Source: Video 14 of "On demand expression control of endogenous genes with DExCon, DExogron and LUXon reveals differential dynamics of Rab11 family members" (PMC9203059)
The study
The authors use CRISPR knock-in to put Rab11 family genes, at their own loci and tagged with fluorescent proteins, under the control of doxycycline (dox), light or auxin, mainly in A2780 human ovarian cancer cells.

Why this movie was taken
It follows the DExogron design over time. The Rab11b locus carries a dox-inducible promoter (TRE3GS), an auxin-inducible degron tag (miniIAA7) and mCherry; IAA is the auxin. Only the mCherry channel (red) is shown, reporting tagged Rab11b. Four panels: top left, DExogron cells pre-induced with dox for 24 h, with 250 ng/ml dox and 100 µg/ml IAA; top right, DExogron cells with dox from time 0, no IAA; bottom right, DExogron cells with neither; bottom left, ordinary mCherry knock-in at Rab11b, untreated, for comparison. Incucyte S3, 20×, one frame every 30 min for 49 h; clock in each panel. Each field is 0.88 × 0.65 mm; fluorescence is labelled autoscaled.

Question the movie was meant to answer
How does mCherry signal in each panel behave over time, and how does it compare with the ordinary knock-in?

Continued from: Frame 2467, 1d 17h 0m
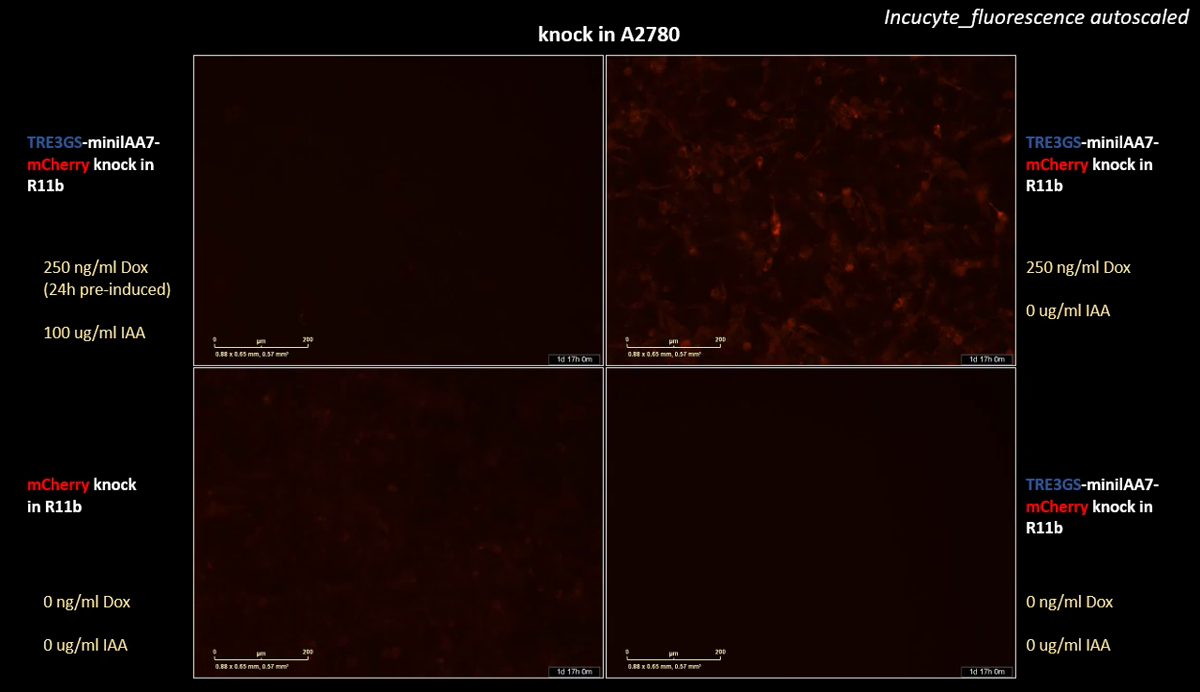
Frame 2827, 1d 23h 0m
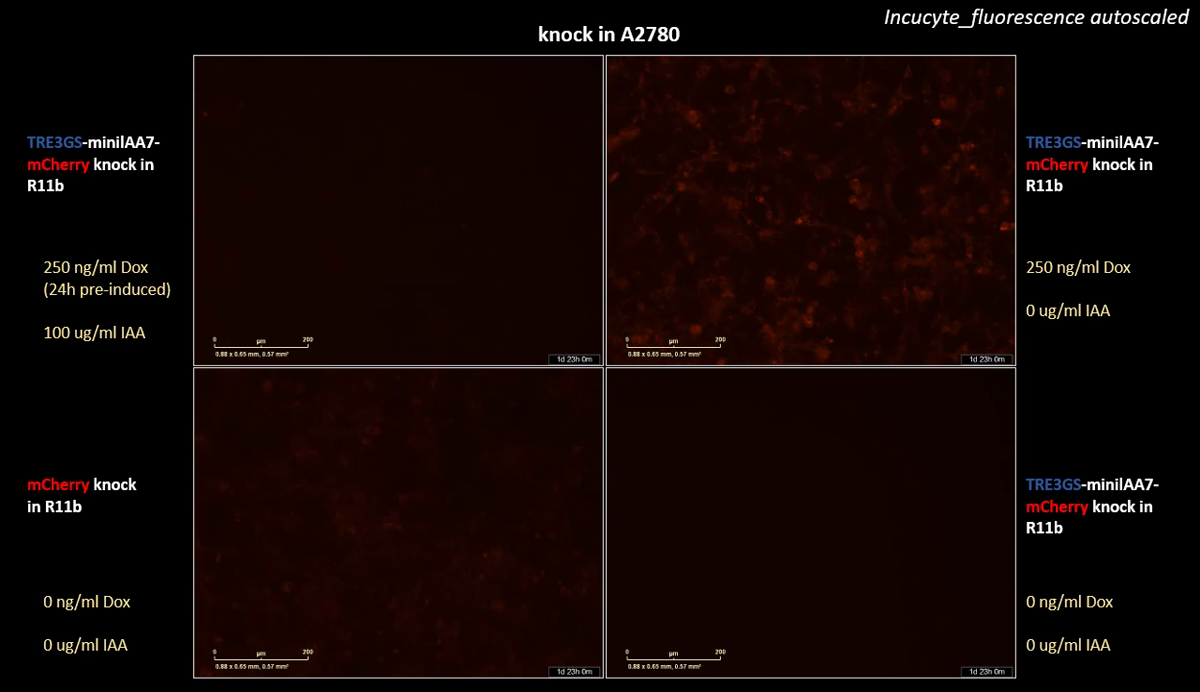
Rab11b in the dox-treated cells keeps slipping. Over these six hours mCherry falls by about 6% and the field ends with fewer very bright bodies, while total mCherry in the knock-in cells holds or rises slightly. Loss therefore still exceeds synthesis by a small margin. Division dilutes the pool, and dox could be running down, although it is known for its long half-life (PMC4014509). Because the knock-in and uninduced cells show no parallel fall, a change of display scale is an unlikely cause.

The narrow mid-field form from 41 h draws into a brighter, lobed cluster by 42 h, then a smaller block by 43 h, after which I cannot follow it. My suggestion that those cells were respreading thus held only briefly. By 47 h many cells look compact, several with Rab11b around a darker, probably nuclear, centre, and fewer long processes stand out. Crowding may be limiting spreading, though cell number cannot be judged here.

With IAA, cells remain depleted despite dox, with only barely visible specks. Uninduced cells stay dark.

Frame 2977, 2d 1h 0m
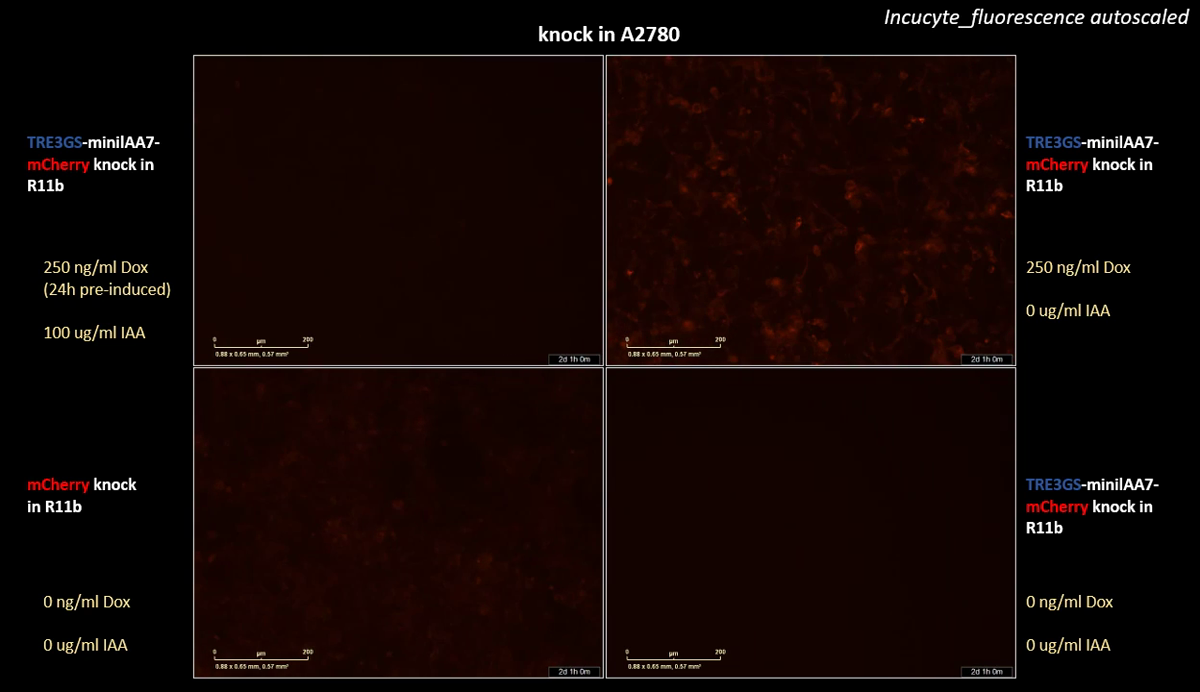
Dox-treated cells end the movie with Rab11b still drifting down: mCherry loses a further 4% or so in two hours and stands about a quarter below its peak near 28 h, while total mCherry in the knock-in cells is at or slightly above its earlier level. The cells still reshape. A long, curved process near mid-field is lost, while thin new ones, some several tens of µm long, stand out elsewhere by 49 h. That weakens my idea that crowding limits spreading. A bright, compact cell toward the upper edge stays compact until about 48 h, looks uneven at 48.5 h, then becomes a short row of bright spots about 40 µm long by 49 h. It may be dividing, fragmenting or respreading, and the movie stops too soon to tell.

With IAA, Rab11b remains almost undetectable despite 49 h more dox, so the degron still outpaces synthesis. Knock-in cells stay dim but above both the IAA-treated and the dark, uninduced cells. Dox and IAA thus appear to set Rab11b above or below its native level, though autoscaling prevents exact ratios, and reversal by washing out IAA is untested here.

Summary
Rab11b level in the DExogron cells depends on two opposing controls: dox drives synthesis from TRE3GS, and IAA should send the degron-tagged protein to the proteasome. Pre-induced cells start with abundant mCherry-Rab11b. The first half hour's dimming is shared with the knock-in, so it probably reflects cell shape or focus. After that their signal falls with a half-time near 2.5 h, drops below the native-promoter population at 4 to 4.5 h, is nearly gone by about 9.5 h, and stays so to 49 h despite dox. A few compact bodies fade more slowly.

Newly induced cells show no clear mCherry at 3 h, become faintly detectable near 6 h, and climb steadily, passing the knock-in average near 13 h. The rise slows after about 22 h and peaks near 28 h. mCherry then declines by about a quarter to 49 h, so the balance first favours synthesis, then slightly favours loss; there is no long plateau. Cells keep reshaping, concentrating or spreading Rab11b. At about 28 h one round cell becomes a bar and then a touching pair, the best division candidate, but no furrow is resolved. Uninduced cells stay essentially dark. The knock-in's bright spots flatten over the first day while its total mCherry holds or rises slightly.

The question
Directions and order are answered clearly; amounts only partly. At 0 h, pre-induced cells exceed the knock-in, while both DExogron populations without prior dox are dark. By 12 h, IAA holds the pre-induced population below the knock-in, and the newly induced one about equals it. At the 28 h peak, dox-treated cells average about twice the knock-in in displayed signal. At 49 h they are still about one and a half times as bright, followed by the knock-in, then IAA-treated and uninduced cells, both almost dark. After 24 to 25 h of dox, the new cells reach 85–90% of the pre-induced starting level. Opposite trends in the panels argue against one display change explaining the results, but autoscaling, differences in cell number and possible focus changes prevent firm ratios. Without a pre-induced panel lacking IAA, attribution to the degron rests on comparison across panels. A companion recording (Video 15) helps: there, IAA removes degron-tagged mCherry-Rab11b while untagged-for-degradation mNeonGreen-Rab11a stays bright, so the cells and dox-driven expression persist.

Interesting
1. Compact bodies keep mCherry long after spread cells lose it, and some move (12 h, 23.5 h). One was round from 4.5 to 7 h, then trailed an extension and travelled, so it was probably a living cell. Weak F-box expression or mCherry in lysosomes could explain the persistence; others may be debris. The persistence is clear, the cause uncertain. Phase imaging, a death dye, a lysosome marker and F-box staining would separate these.

2. Dox-induced Rab11b peaks near 28 h, then falls by about a quarter without a matching fall in the knock-in. Dilution by division, promoter silencing or declining dox are possible. In companion movies the fall recurs, more weakly, in the Video 15 line and hits the degron-free Rab11a too, but is nearly absent in the non-degron cells of Video 13, so the degron alone is not an obvious cause. I am confident of the fall, not of its reason. Refreshing dox at 28 h, with cell counts and Rab11b mRNA, would test it. Cells also differ widely in Rab11b throughout; sorting bright and dim cells and regrowing them would show whether that state is inherited.

3. Rab11b-rich cells show long, quickly changing processes, not evident in knock-in cells. In other work Rab11a/b are linked to filopodium-tipped protrusions in invading cancer cells (PMC12227070), so excess Rab11b might promote protrusion, but dim signal and crowding could simply hide native cells' processes, so confidence is low. Comparing shape and migration with a membrane marker across dox doses, with IAA rescue and a dox-only parental control, would test it.

